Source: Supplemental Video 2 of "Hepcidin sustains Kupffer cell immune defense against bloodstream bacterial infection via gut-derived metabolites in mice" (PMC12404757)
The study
Hepcidin is a hormone, made mainly by hepatocytes, that controls iron in the body. The authors infect hepcidin-1 knockout (Hamp1–/–) and wild-type (WT) mice intravenously with bacteria, image the liver in the living animal, and test whether hepcidin affects how the liver deals with bacteria in the blood.

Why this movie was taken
Kupffer cells are the macrophages resident in the liver, lying in the vascular space of its sinusoids. The movie follows them together with circulating bacteria by intravital confocal microscopy. Left panel: Hamp1–/–; right panel: WT. Blue: Kupffer cells (the stain is not given in the text available). Green: GFP-labeled E. coli. Overlap of the two may look cyan or white. The printed clock runs from 00:00:00 to 00:25:00, read here as hours:minutes:seconds (25 min); its format, and the time of zero relative to injection, are not stated. No scale bar is visible.

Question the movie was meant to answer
How do Kupffer cells and circulating E. coli interact over time in each genotype, and does this differ between Hamp1–/– and WT mice?

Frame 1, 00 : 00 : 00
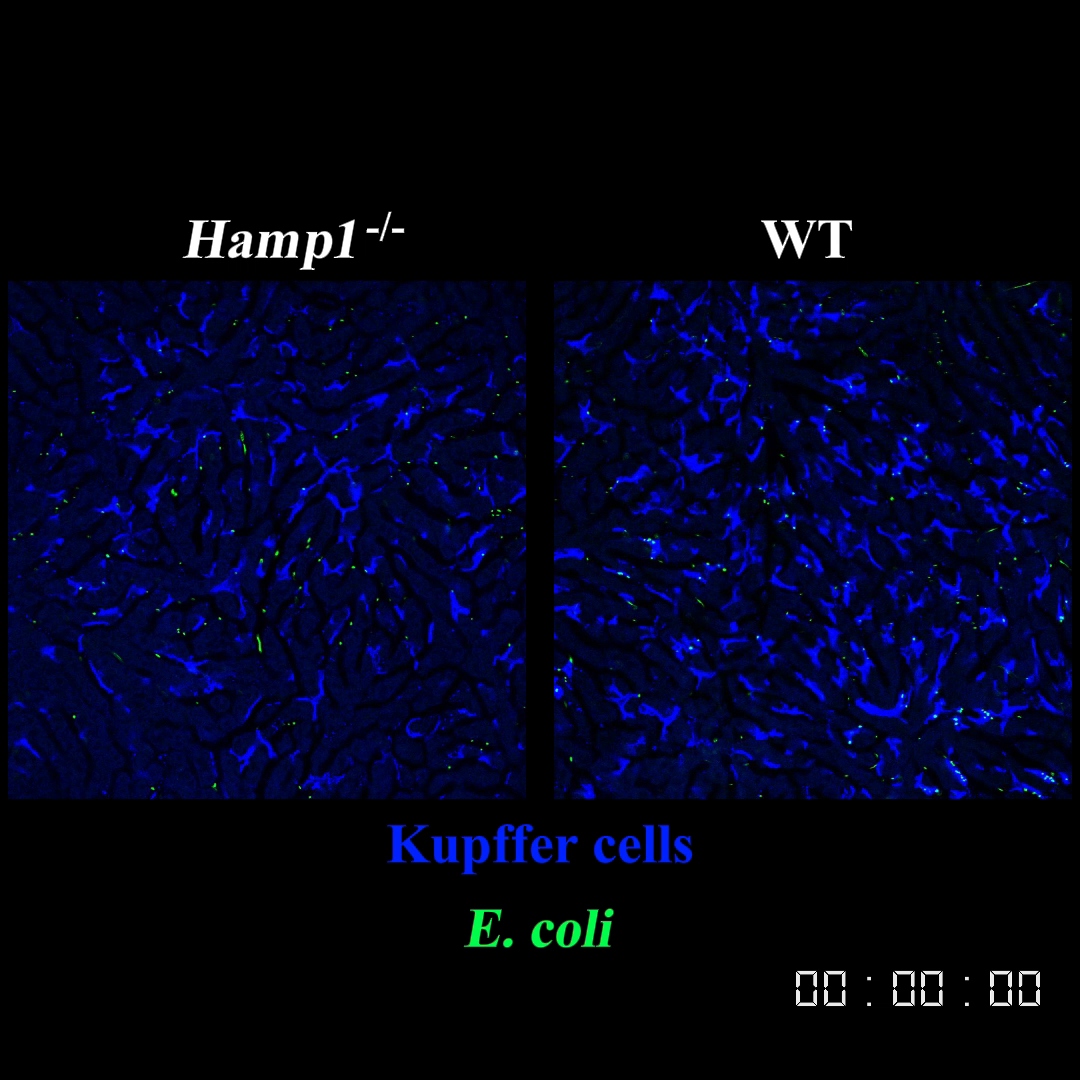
The liver is filtering bacteria from blood, and in WT the filter is already holding prey. Kupffer cells sit inside the sinusoids, the dark branching channels between faintly visible hepatocyte plates, and reach processes into the flow. From other work, they catch passing bacteria with complement and scavenger receptors, then engulf and kill them. Hepcidin normally makes cells degrade ferroportin, the iron exporter; without it, plasma and hepatocyte iron rise while macrophages tend to lose iron. The comparison asks whether that loss alters capture, either through the macrophages themselves or through iron available to bacteria.

At clock zero, E. coli are present in both livers, so they had already reached the sinusoids. In WT, many bacterial spots overlap stubby, branched Kupffer cells, several on some cells, which fits binding or uptake, though overlap cannot separate the two. In Hamp1–/–, more bacteria lie apart from Kupffer cells; short streaks in both livers are probably bacteria carried by blood during the scan. The knockout's Kupffer cells look sparser and thinner, so it may present less capturing surface, but staining, imaging depth or choice of field could also explain this. One frame cannot show whether bacteria are arrested, or whether both movies began equally long after injection.

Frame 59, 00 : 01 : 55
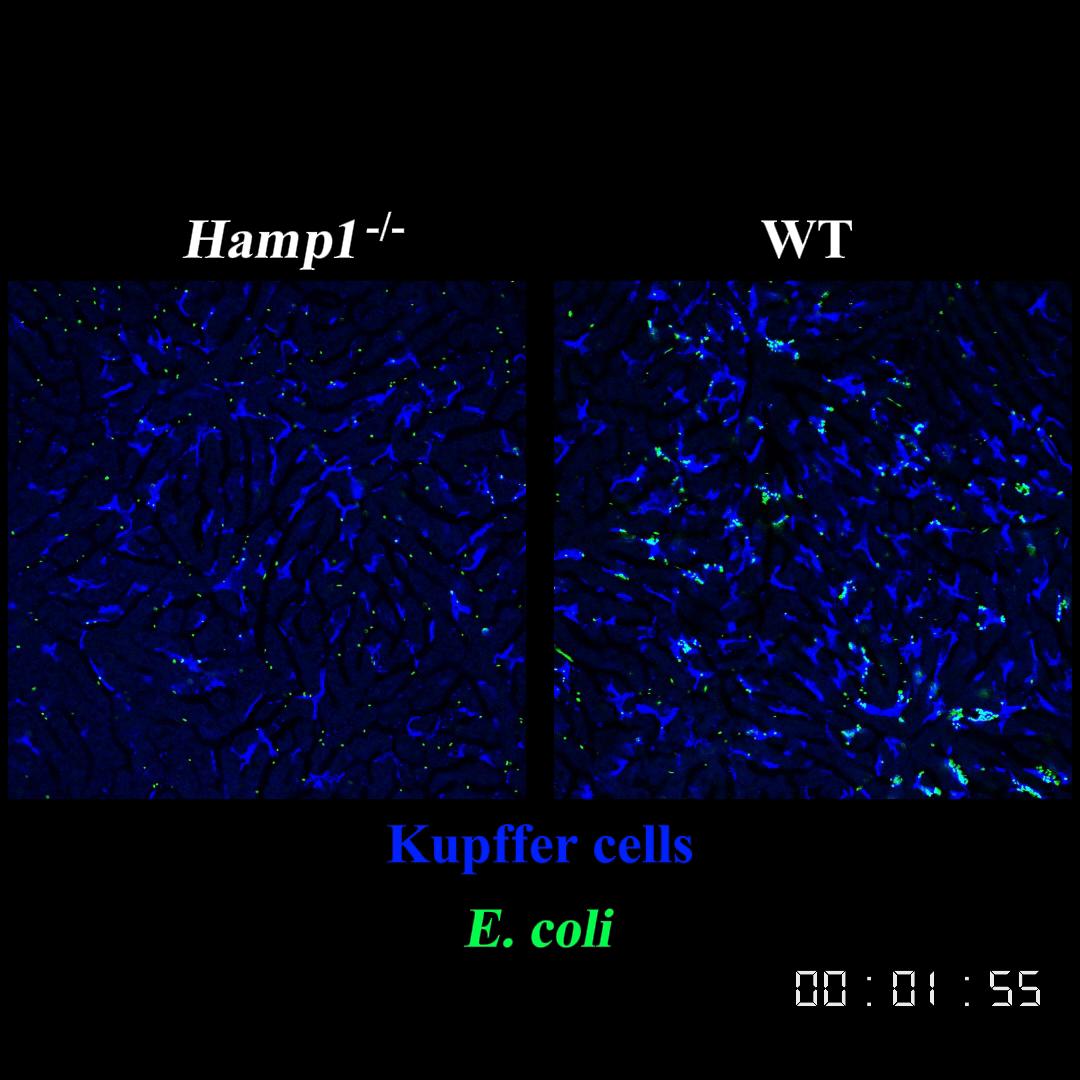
WT Kupffer cells are now pulling E. coli out of the blood and keeping them, while most bacteria in the knockout pass without being held. In WT, single spots build into clusters on the same cells, mostly within the first minute, and then stay put as more bacteria are added. The macrophages themselves hardly move, so flow delivers the prey and surface receptors probably arrest it; engulfment may follow but is not resolved. Loading is uneven: some cells carry many bacteria and neighbours few, perhaps because sinusoids differ in flow. A few clusters extend beyond visible Kupffer cell signal, so out-of-plane processes or other cells may hold them.

In Hamp1–/–, the bacteria in view roughly double, from about 100 to 200 spots, so lack of supply is an unlikely explanation. About three-quarters lie off Kupffer cells, and most of these have changed place by the next scan about 8 seconds later; only about one in eight stays put for some 50 seconds. Macrophages gain some single spots, but none builds a cluster. Weaker binding, fewer capturing cells or different flow remain possible.

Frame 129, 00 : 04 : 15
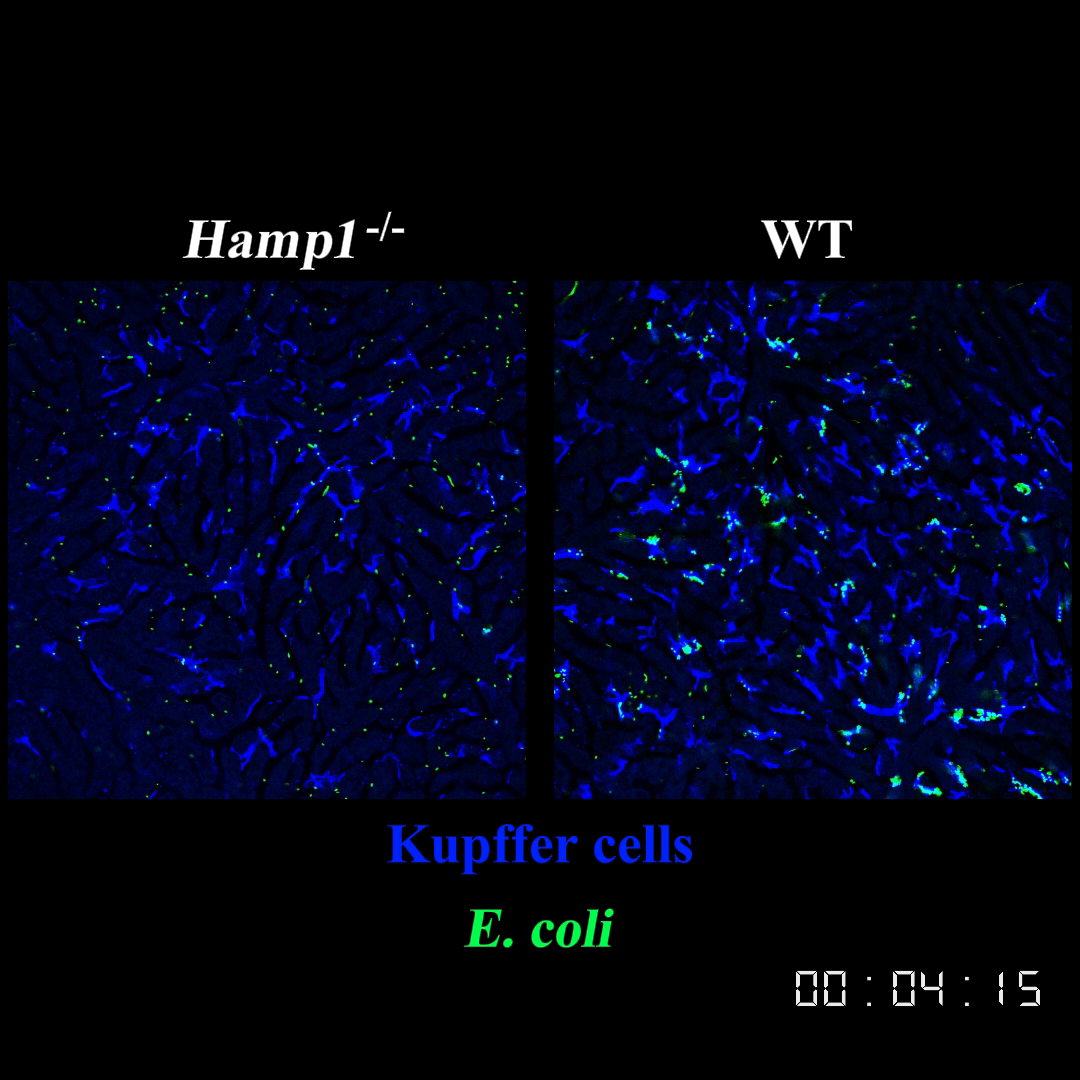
WT Kupffer cells keep what they have caught and add to it more slowly, so capture has moved from a rapid early phase to steady accumulation. The established clusters stay on the same cells for the whole interval. One string of bacteria lengthens along a Kupffer cell process, and a few lightly loaded cells gain spots. Streaks, probably bacteria swept along by blood, still pass close to these fixed clusters, so the clusters reflect firm binding or uptake rather than stalled flow. Many neighbouring macrophages remain nearly empty, so a shortage of free cells probably does not explain the slowdown. Loose bacteria that change place are about as many as in the second minute, so loss of prey is not yet evident either; the binding sites best placed in the flow may be filling first.

In Hamp1–/–, most of the single bacteria away from Kupffer cells still change position, but about one in five now stays put for some 50 seconds, so bacteria have begun to lodge outside the macrophages. Slightly more Kupffer cells hold a spot or two, and no comparable clusters form. Capture by macrophages is therefore weak rather than absent, and with bacteria still arriving, poor arrest fits better than a delayed start. Iron-depleted macrophages or altered receptors are possible causes, but the movie cannot test either.

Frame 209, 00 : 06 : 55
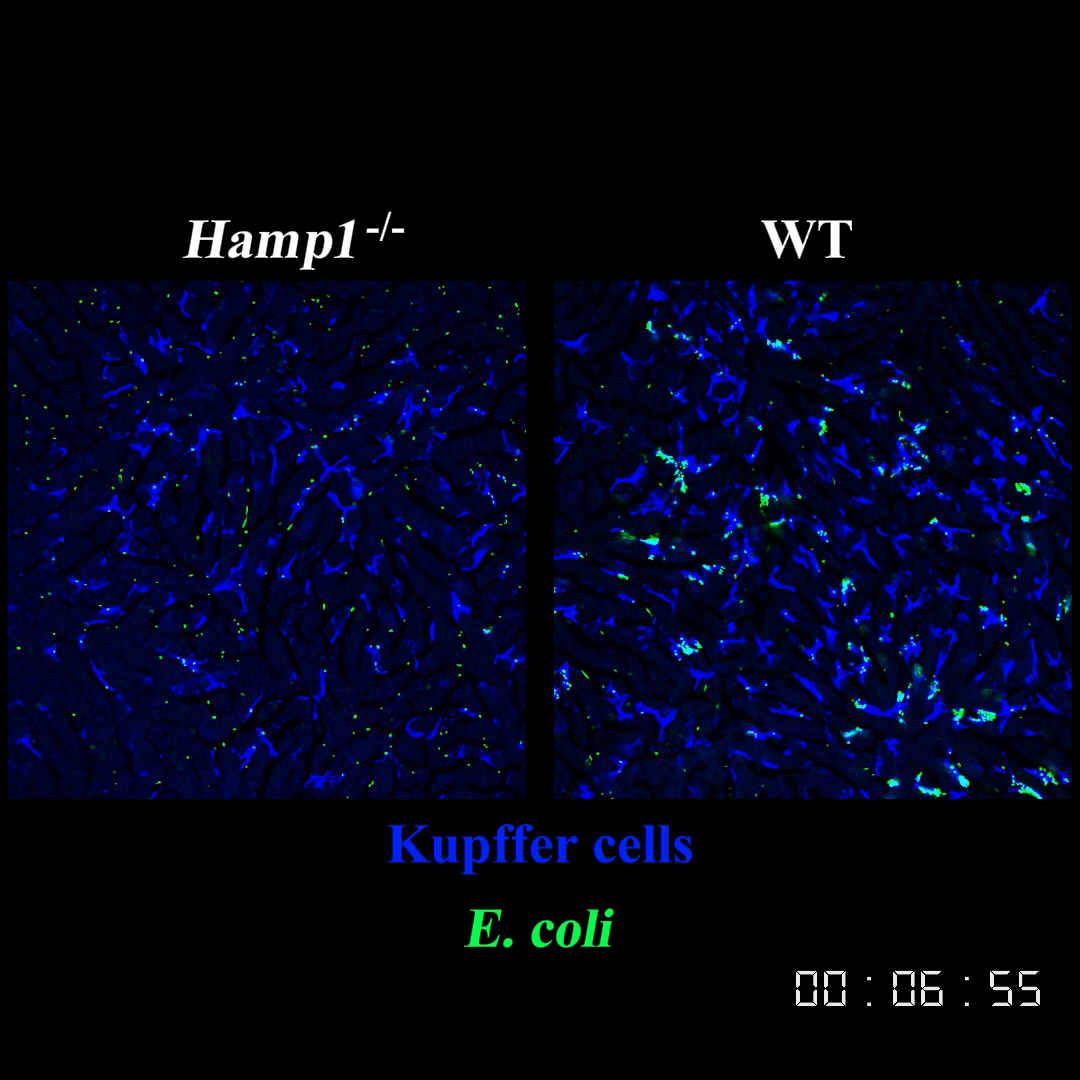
WT Kupffer cells are now mainly holding their catch and adding to it slowly. The same macrophages carry the same clusters throughout; a branched cell left of centre becomes more densely lined with E. coli, while most others change little. Loose bacteria that change place between scans fall by about a fifth, and a scattered group near the lower left disperses early, yet brief streaks show that some still circulate. This fits depletion of prey from blood, although the movie does not measure blood counts. The total away from Kupffer cells does not fall, because more of these bacteria now stay in one place. The persistent GFP means captured bacteria have not visibly lost their signal; it does not show whether they are alive or inside phagosomes. A few Kupffer cells fade or appear, probably from small focus shifts rather than migration.

In Hamp1–/–, loose bacteria remain common, but nearly a third of those off Kupffer cells now hold one site for some 50 seconds. More macrophages carry one or a few lasting spots, while large clusters remain absent. Bacteria can therefore stop in these sinusoids; what the knockout lacks is their concentration on Kupffer cells, consistent with inefficient arrest or weak retention there.

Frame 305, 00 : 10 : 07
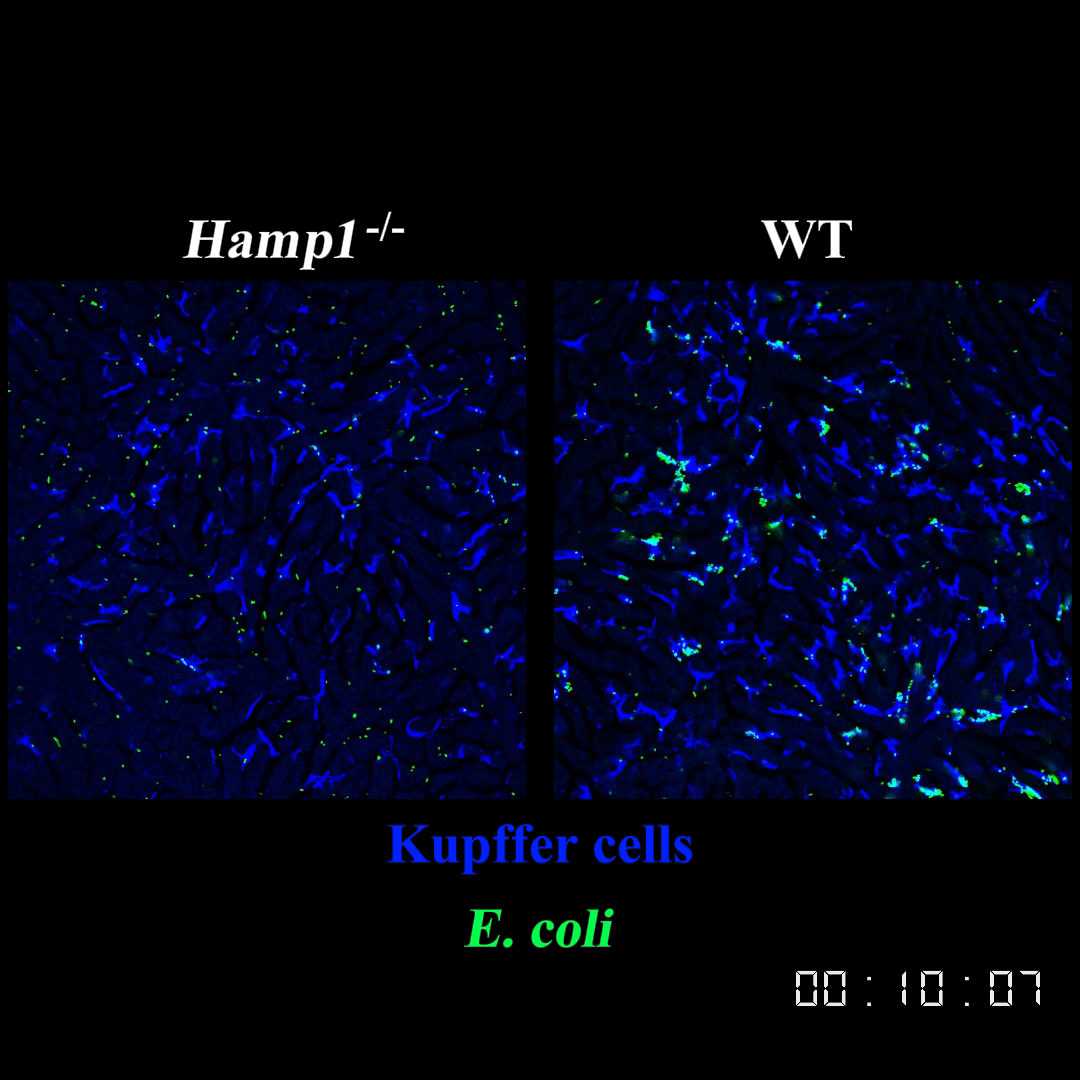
WT Kupffer cells have reached a near-plateau: they hold their catch for the whole interval and add little. The branched, heavily lined cell and the other large clusters keep their places and outlines, so these bacteria are firmly bound or already internalised, and GFP loss is not yet a general feature. One cluster near the centre dims, but a neighbouring patch varies too, so a focus shift is as likely as digestion or release. Brief streaks recur between the fixed clusters until at least 09:36, so blood still delivers some bacteria; prey is probably reduced rather than exhausted.

In Hamp1–/–, single bacteria remain numerous, with no clear decline, and they now fall into two groups. More than half of those off Kupffer cells change place within seconds to a minute, while over a third hold one site for some 50 seconds and more than a quarter for about two minutes. Most of the held bacteria lie clear of any visible Kupffer cell, so they may be lodged on endothelium, on unlabelled cells or in narrow sinusoids. More macrophages keep one or a few spots, but too few bacteria collect on any of them for large clusters to grow. The genotypes therefore differ most in where bacteria stop.

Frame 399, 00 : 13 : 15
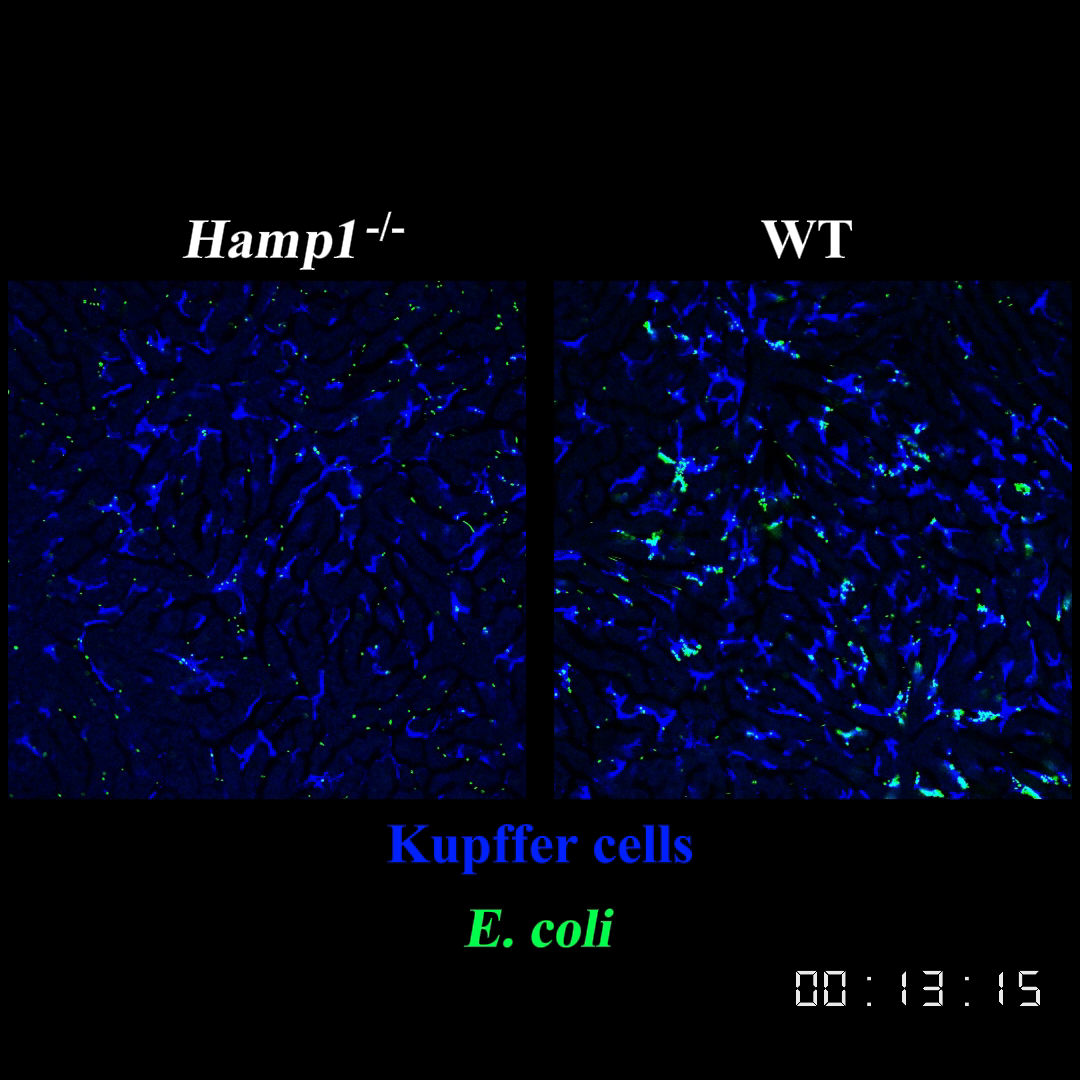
WT Kupffer cells remain on their plateau, holding their bacteria while blood keeps bringing a few more past. The heavily lined branched cell and the other large clusters keep their positions for another three minutes, and parallel streaks beside fixed clusters at 13:15 show that flow continues and the blood is not yet cleared. One compact cluster above the centre shrinks within about the first minute and stays smaller, with more of its remaining signal overlapping the Kupffer cell. Its outer bacteria may have detached or been drawn inward, but a small focus change could look the same. Elsewhere GFP persists, so widespread digestion is not evident.

In Hamp1–/–, loose bacteria still move through the sinusoids, and a curved streak near the right edge shows that at least some travel with blood there, so generally stalled flow is an unlikely reason for the poor capture. Alongside them, nearly four in ten bacteria off Kupffer cells stay put for some 50 seconds; a small group near the upper right edge keeps the same sites through the interval. A few macrophages carry small groups without building large clusters. The defect is therefore in arrest or retention on Kupffer cells, not in bacteria stopping at all; its molecular cause is not visible here.

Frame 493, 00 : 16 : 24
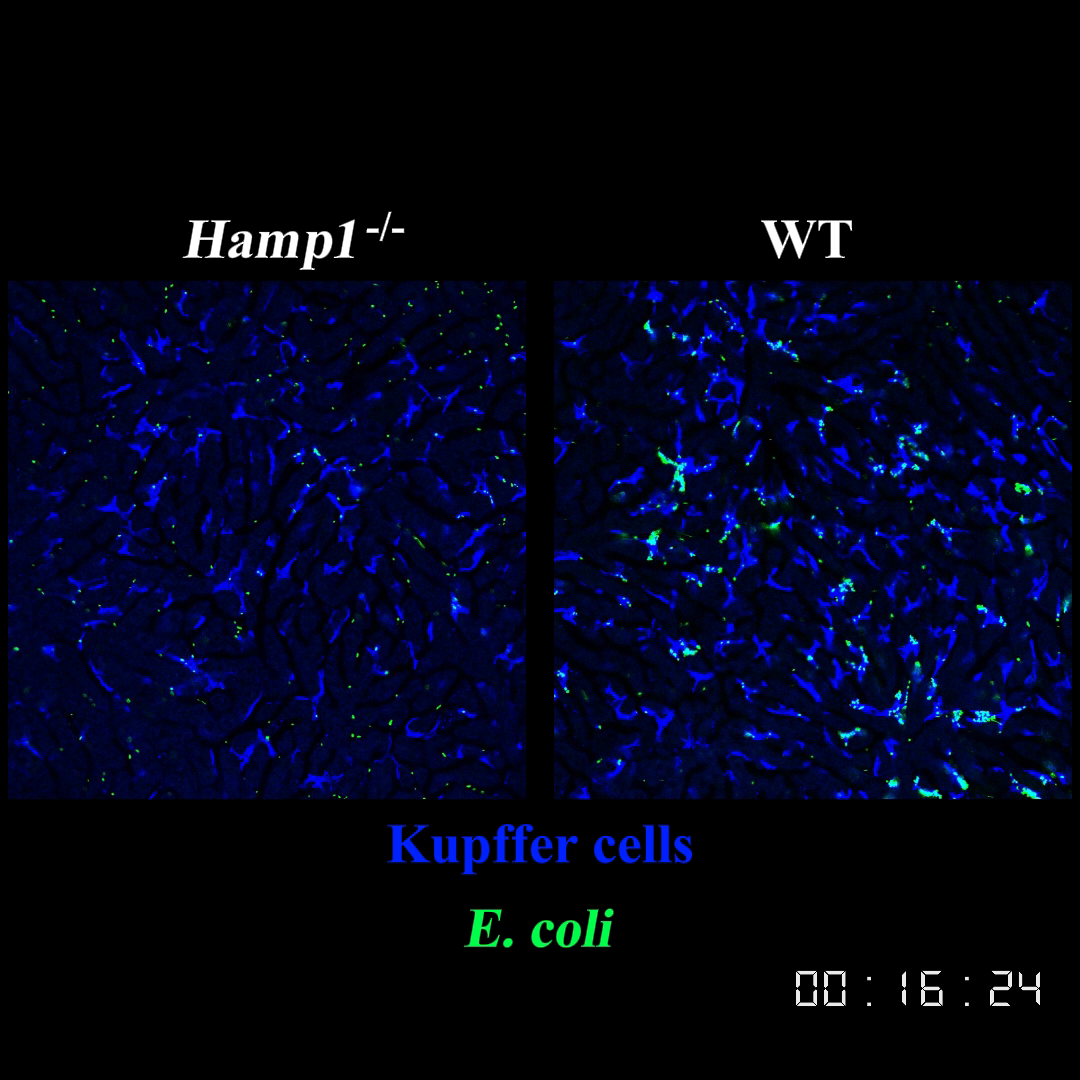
WT Kupffer cells are still on their plateau, and the main new evidence is how durable their grip is: the heavily lined branched cell and the other large clusters keep their places for another three minutes while blood keeps moving past. Bacterial streaks recur along the same sinusoids on the left, with a curved one near the centre at 14:48, so some E. coli still circulate without visibly enlarging the clusters. New catches instead appear as scattered single spots on lightly loaded Kupffer cells, so total signal stays level while the load begins to spread. Perhaps the full cells have used up nearby binding sites. A small group of bacteria near the centre thins within the first minute and stays reduced; release, uptake or a slight focus change could each explain that, and it remains an exception.

In Hamp1–/–, loose single bacteria remain common, though fewer change place in each scan than in the first minutes. About four in ten of those off Kupffer cells hold their sites, and the few small groups on macrophages do not grow into clusters. Concentration on Kupffer cells has therefore not caught up with time, which again argues against a merely delayed start.

